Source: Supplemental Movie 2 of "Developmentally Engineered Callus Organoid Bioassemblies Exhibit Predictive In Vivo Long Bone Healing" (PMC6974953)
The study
The authors grow cells from human periosteum (hPDCs) as small spheroids of about 250 cells each in agarose microwells, in a serum-free chondrogenic medium containing BMP-2, GDF5, TGF-β1, BMP-6, FGF-2 and a Rho-kinase inhibitor. The paper calls modules cultured for 21 days "callus organoids", and tests them as building blocks for larger implants.

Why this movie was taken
Before assembling thousands of modules, the authors looked at a single pair of callus organoids placed together after long-term culture, by which time they have secreted extracellular matrix. The images appear to be transmitted-light (bright-field type) greyscale, a single panel, with no fluorescent marker. The two large dark bodies are the organoids; the circular outlines around them are probably the well, though the paper does not describe the well used here. The text refers to a period of about 24 h; frame interval and scale are not given, and no clock or scale bar is visible.

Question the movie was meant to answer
How do two callus organoids behave over time when left in contact with each other?

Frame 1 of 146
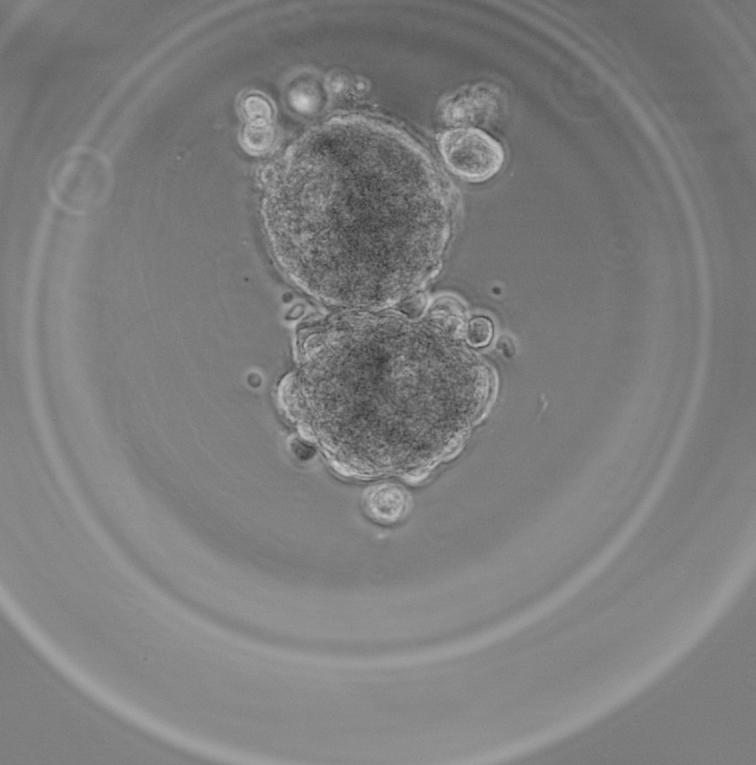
Two callus organoids, each grown from a few hundred periosteum-derived progenitors, are touching but still two separate tissues. In the chondrogenic medium such cells typically progress from condensation toward cartilage-like cells, surrounding themselves with a matrix rich in collagen and proteoglycan. The dense, grainy interiors fit packed cells and matrix scattering light, although unlabelled images cannot separate the two or show cell identity.

In other spheroids, fusion begins when surface cells adhere across the contact through cadherins and integrin-matrix links. Cortical actomyosin tension and cell rearrangement then widen the neck and round the pair, much as two viscous drops coalesce. Stiff matrix resists that flow, so the test is whether matured organoids can still merge. Rho-kinase inhibition, if still present, would probably weaken the contractile pull.

At this point the organoids meet along a short interface, with deep clefts at both sides and each outline still traceable. The upper organoid is nearly spherical with a smooth rim, suggesting a cohesive surface layer, whereas the lower one carries bulging lobes, probably loosely held or rounded peripheral cells. Rounded bodies around both, including some in one cleft, may be shed, poorly integrated or dying cells. Contact alone does not show that adhesion has formed.

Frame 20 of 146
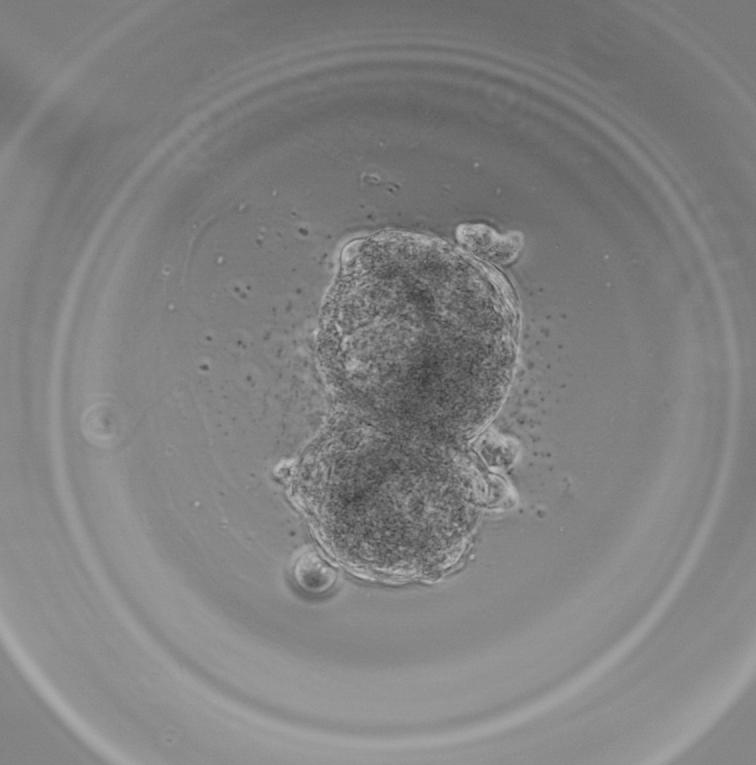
The two organoids have gone from touching to joined: adhesion has probably formed across the contact and the tissues are starting to coalesce. The neck between them has widened by roughly half, the clefts are shallower, and the grainy tissue now runs through with no clear boundary. The widening comes in two steps. The neck is already a little wider when sharp focus returns at frame 8, holds nearly steady, then widens again between about frames 14 and 17. Such zippering fits surface cells binding each other, whereas the pair has shortened by only about 5%, so bulk rounding lags, perhaps because matrix resists flow.

The joined pair also turns as one by about 15–20°, mostly after frame 14, without the contact slipping open, which is early evidence that the joint carries load.

Peripheral cells are being recruited. A large rounded body beside the upper organoid flattened into a crescent along its rim, and another became a low dome, as expected when cells adhere and spread. The lower organoid's lobes have smoothed too. These bodies were therefore not all dying or shed, although one below the pair stays round.

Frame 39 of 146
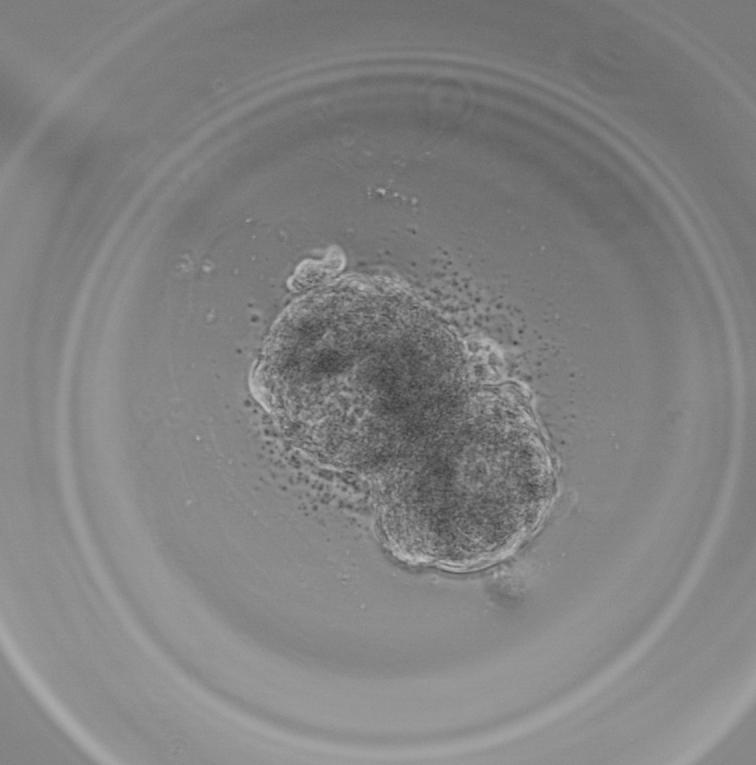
The fusing organoids now behave as one mechanical unit. The pair turns by roughly 50°, mostly between frames 26 and 36, and the neck neither twists visibly nor opens. The attached bodies and dark internal patches are carried round with it. This strengthens the case for real adhesion across the contact, since a loose contact would probably slip or hinge. What drives the turn is unclear: uneven pulling by surface cells or traction on the well is possible, but so is passive drift in the medium.

Coalescence itself advances slowly. The neck is only about a tenth wider, the pair is slightly shorter, and both organoids keep a distinct curve, as expected if matrix limits cell rearrangement. The surface remodels more visibly. Lobes on the lower organoid have flattened into its rim, probably as peripheral cells spread, while a grainy cluster still occupies one cleft. Dark tissue spans the neck, but thickness alone could produce that, so cell mixing is not shown.

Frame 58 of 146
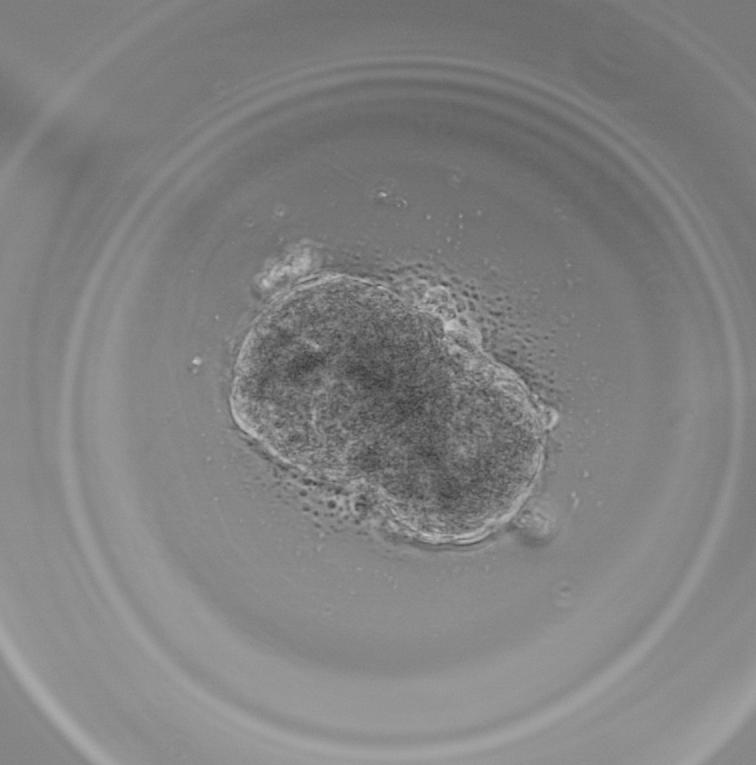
The pair is now rounding as a single tissue, and the two sides of the neck close at different rates. The cleft that held the grainy cluster fills fastest, mostly between frames 42 and 49, as the smaller organoid's shoulder merges into a nearly straight flank. The opposite cleft shrinks more gradually and remains a shallow notch. The neck widens by perhaps another tenth while the long axis shortens only slightly, so remodelling near the surface still outpaces bulk rounding.

A smoother, more continuous rim runs along much of the pair, consistent with surface cells spreading and linking into a shared layer whose tension would pull the clefts outward. Cells or matrix filling the groove could give the same outline. The cluster remains outside the flank, so it has not clearly been absorbed. A small bleb-like body persists on the smaller organoid from about frame 45, so the surface is not uniformly smoothing. The joined pair also turns another 15° or so without bending at the neck, as expected of a firm union.

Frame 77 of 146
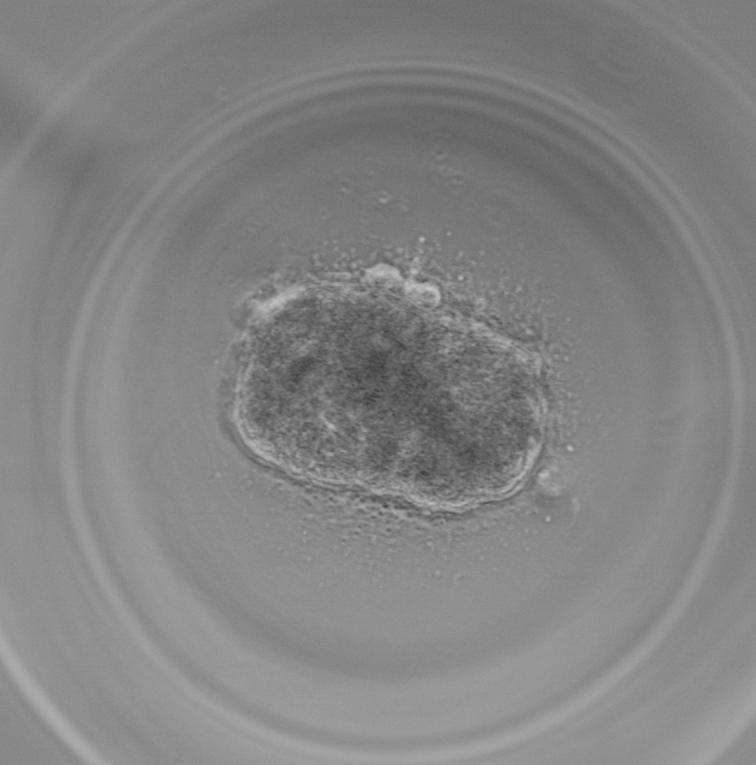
The two organoids are losing their separate outlines, as the notch that lagged behind earlier fills to little more than a ripple. The shared neck is probably another 5–10% wider and now approaches the larger organoid's width, while the long axis shortens only a few percent. The union therefore still advances mainly by filling the waist. A continuous rim now follows both flanks, consistent with a shared surface layer under tension, though matrix deposited there could look similar.

The periphery sorts in two ways. The smaller organoid's bleb broadens into a pointed corner and then largely merges into the rim, and the grainy cluster on the larger organoid flattens against it, as expected of cells spreading. At the former cleft, however, the other cluster resolves into two rounded bodies protruding from the flank, perhaps excluded or dying cells.

The pair turns another 15–20°, carrying a recognisable dark patch in the larger organoid with it. Such retained landmarks argue against extensive mixing there, fitting tissue held by matrix.

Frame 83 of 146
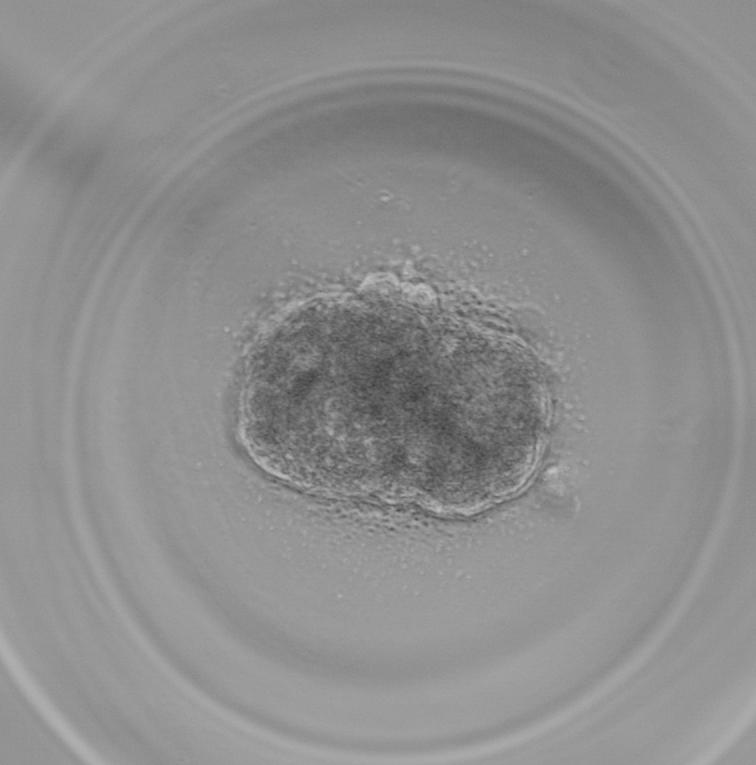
Coalescence has nearly paused over this short interval: the joined organoids keep almost the same length, neck width and orientation, while their surface continues to remodel. The grainy cluster on the larger organoid, already flattening, sinks into the rim by about frame 80, leaving a smooth curve. This fits peripheral cells spreading into the surface layer, though a slight focus change could exaggerate the loss of bright contrast.

The two rounded bodies at the former cleft now sit lower and look less distinct. They may be starting to integrate, so my suggestion that they were excluded or dying is less secure, but they remain recognisable.

On the opposite flank, the ripple sharpens into a small notch by frame 83, and the smaller organoid's shoulder is a little more distinct. Waist filling is therefore not strictly one-way; local surface tension or a shifting focal plane could explain this. The larger organoid's dark patch stays in place, again giving no sign of extensive mixing there.

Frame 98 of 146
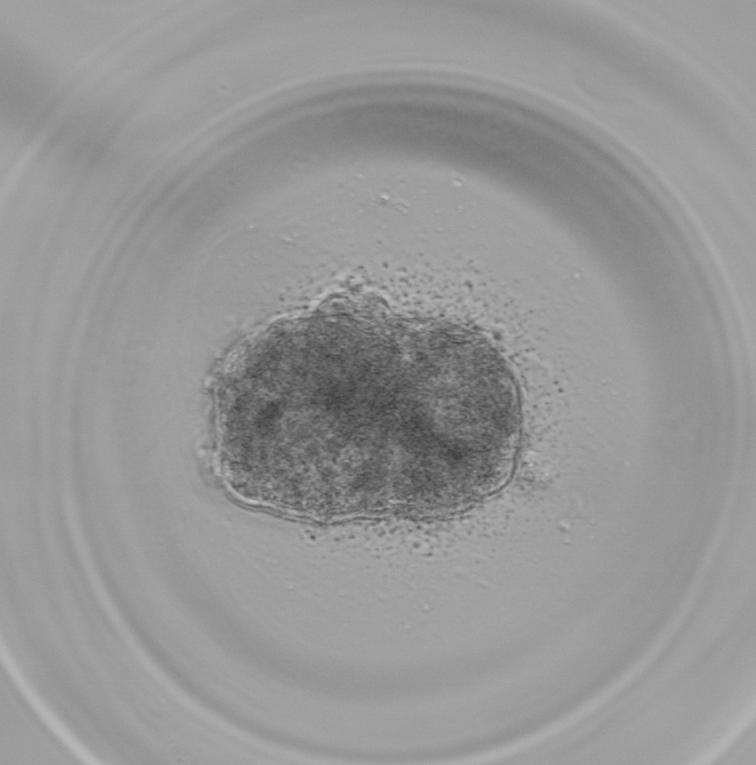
The fused tissue resumes filling its waist, although bulk rounding has stalled. The notch that sharpened by frame 83 becomes shallow within a few frames and is only a ripple by frame 98, so that reopening was transient or partly a matter of viewing plane. The neck gains perhaps another 5%, while the long axis stays the same within measurement error. Surface tension, cell spreading or matrix in the groove could each smooth this flank.

On the opposite flank, the two rounded bodies broaden from about frame 91 into one low, grainy mound, whose edge now runs into the larger organoid's rim. This favours spreading and integration over exclusion, though the mound still protrudes and rim contrast changes as the field brightens. The larger organoid's far end carries small surface irregularities, so its rim is not uniformly smoothing.

The pair turns by about 15° between frames 83 and 86, then swings back by roughly 5–7° before frame 98. Dark patches in the two halves turn together and stay about equally far apart, as expected of a solid joint with little internal flow.

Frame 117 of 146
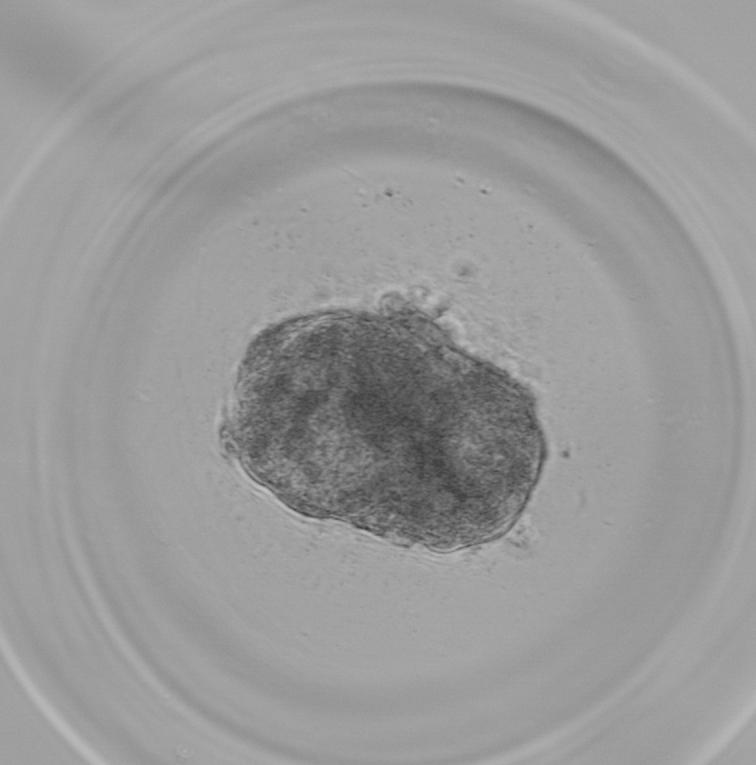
The fused organoids keep moving as one body, and their rotation now runs the opposite way: the pair turns back by roughly 16°, about half of it by frame 104 and much of the rest near frames 114–116. Length and neck width hardly change. Coalescence is thus close to a plateau with the two-lobed shape still readable, as expected if matrix carries the load and surface tension can no longer drive much flow.

The dark patches are carried round with the turn. A dark band across the joint looks more continuous between two paler lobes, although the focal plane also shifted. In other pairs of matured periosteal spheroids, transparent regions were taken as possible matrix, and sections showed two matrix modules with more cells at their interface (PMC9461702); the same arrangement is possible here.

The former cleft remains the active site. A small notch beside the mound at frame 101 smooths into a nearly straight flank by about frame 111, consistent with surface cells or matrix bridging it. The mound shrinks, but by frame 117 rounded bodies again stand out from it and a blurred one lies just beyond. My reading that it was integrating was too strong: some cells probably join the rim while others stay loose or are shed.

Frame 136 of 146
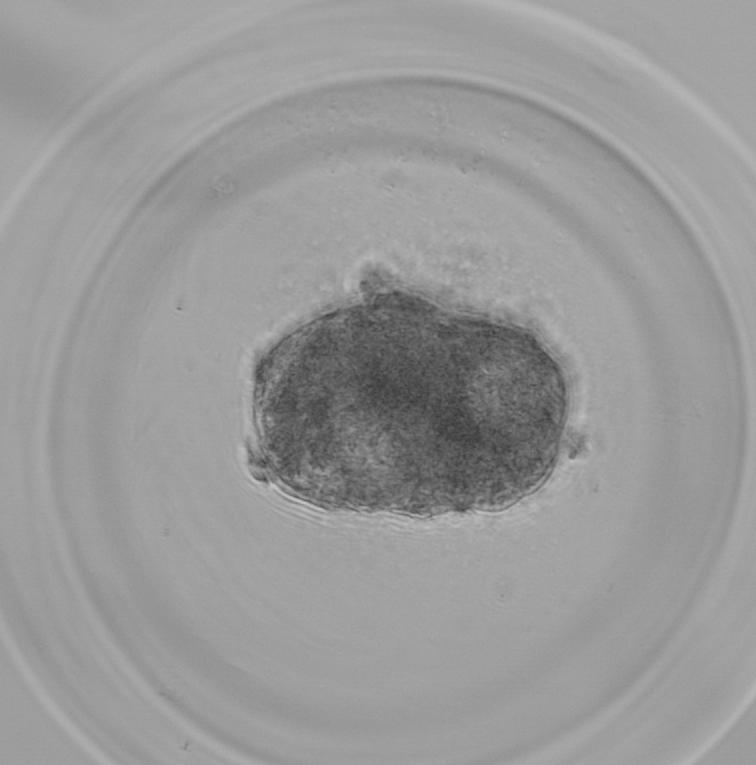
The fused organoids are close to a single blunt oval, and the remaining change is mainly at the surface. The pair reverses direction again and turns back by about 17°, mostly by frame 130, undoing the preceding swing, while its length stays the same within measurement error. The flank opposite the mound goes from nearly straight to faintly convex, so the waist there is essentially gone, consistent with slow, matrix-limited rounding.

At the former cleft, the scattered rounded bodies resolve by about frame 120 into a smooth dome, which becomes as dark as the tissue beneath and shares its rim. Some of those cells have probably been incorporated, while one knob stays perched on top, perhaps a poorly spread or dying cluster. A shallow dip remains beside the dome.

The dark band between two paler lobes persists and turns with the tissue, so it is less likely to be a passing focus effect. Thicker, compacted or more cell-rich tissue at the joint would fit, and the retained pattern again gives no sign of extensive mixing.

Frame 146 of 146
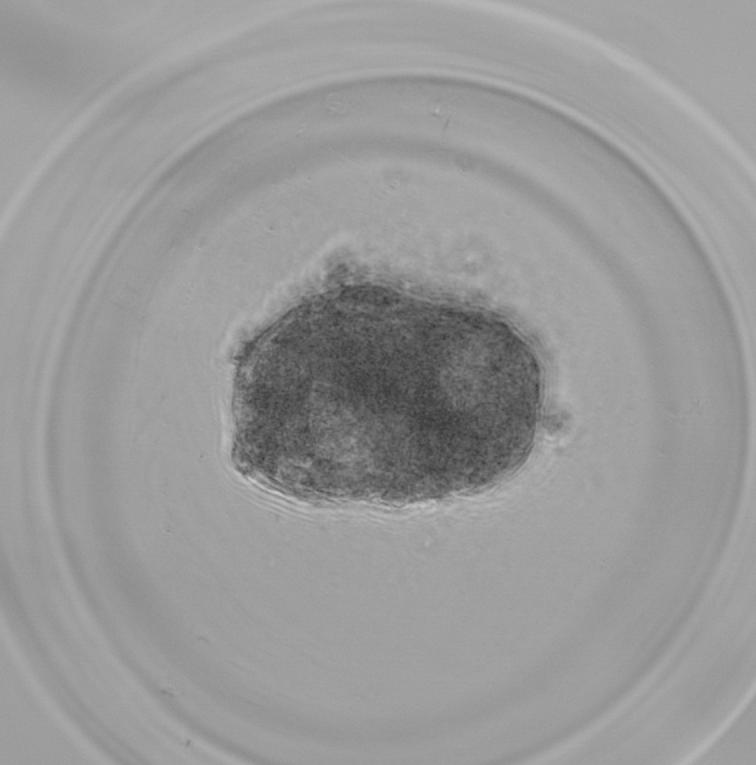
The fused organoids end the movie as one cohesive tissue that has almost stopped changing shape. They drift a little within the well with little turning, and length and width stay the same within measurement error, leaving a blunt oval about 1.4 times as long as wide. The two paler lobes and the dark band between them persist, so the halves have joined without visible large-scale mixing. Stiff matrix resisting the rounding pull would explain this, though weak contractility could too.

Only the surface still remodels. At the former cleft, the dome flattens and the dip beside it becomes a nearly straight flank by frame 146, consistent with cells spreading or matrix filling the groove. The small cluster at the larger organoid's corner also sinks towards the rim. The perched knob and the body at the opposite end remain, and blurred rounded bodies still line the flank beside the dome, so incorporation is incomplete. Cell identity and viability cannot be judged here.

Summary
Two matured callus organoids adhere, fill the groove between them and partly round into one tissue. The likely mechanism is cell adhesion, with surface tension and cell spreading working against a stiff secreted matrix. No clock is shown; if the movie spans the stated 24 h or so, frames are roughly 10 min apart.

At frame 1 the organoids touch along a short interface with deep clefts. By frame 20 the neck is half again as wide, with a clear step between about frames 14 and 17. From frames 26 to 36 the pair turns by about 40° as one body, showing a firm joint. One cleft fills mainly between frames 42 and 49; the other becomes a ripple by frame 77, briefly sharpens at frame 83 and fills again. Nearly all the shortening, about 15%, is over by about frame 77, and the neck gains little after about frame 98, while peripheral cells keep joining the rim. By frame 146 the neck has about doubled, leaving a blunt oval 1.4 times as long as wide.

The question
Left in contact, the two organoids fuse: they join quickly, then coalesce slowly and incompletely into one cohesive tissue. The movie answers clearly for outward behaviour. Frame 1 shows separate outlines, frame 20 the early joint, frame 39 a shared neck turning as one unit, frame 83 the nearly filled waist, and frames 136–146 the stable oval. In a larger study of periosteal spheroid pairs, maturation likewise slowed fusion and more pairs stopped as ovals (PMC9461702).

It answers only partly for what happens inside. Two paler lobes and a dark band persist to frame 146, giving no sign of large-scale mixing. Similar pairs had two matrix modules with more cells at the interface (PMC9461702), but unlabelled images cannot show that here or follow cells across the joint. Matrix-limited rounding is inferred, and one pair cannot show how typical this is.

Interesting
1. *Clefts close unevenly.* The cleft holding loose rounded cells filled first, yet stayed irregular to the end. Those cells may act as filler, or the organoids may simply have met at an angle. Confidence: high for the asymmetry, low for the cause. Test: label or remove peripheral cells, add a viability dye and compare many pairs.

2. *Rotation reverses repeatedly.* The pair turns one way by about 15–20° up to frame 20, about 105° the other way by frame 86, back by more than 20° by frame 117, and forward again by about 17° by frame 136. Fluctuating traction by surface cells could do this, as could passive drift. Confidence: high for the motion, low for the drive. Test: image on non-adhesive wells with tracer beads, with and without myosin inhibition.

3. *A halo of fine particles comes and goes.* Specks gather beside the flanks from about frame 14, are plentiful at frame 39, remain at frame 108 and are nearly gone by about frame 114. They could be shed fragments, vesicles or matrix deposits; matured periosteal spheroids are known to accumulate debris (PMC9461702). Confidence: low, because focus and background brightness also change. Test: take z-stacks with membrane, collagen and death markers.

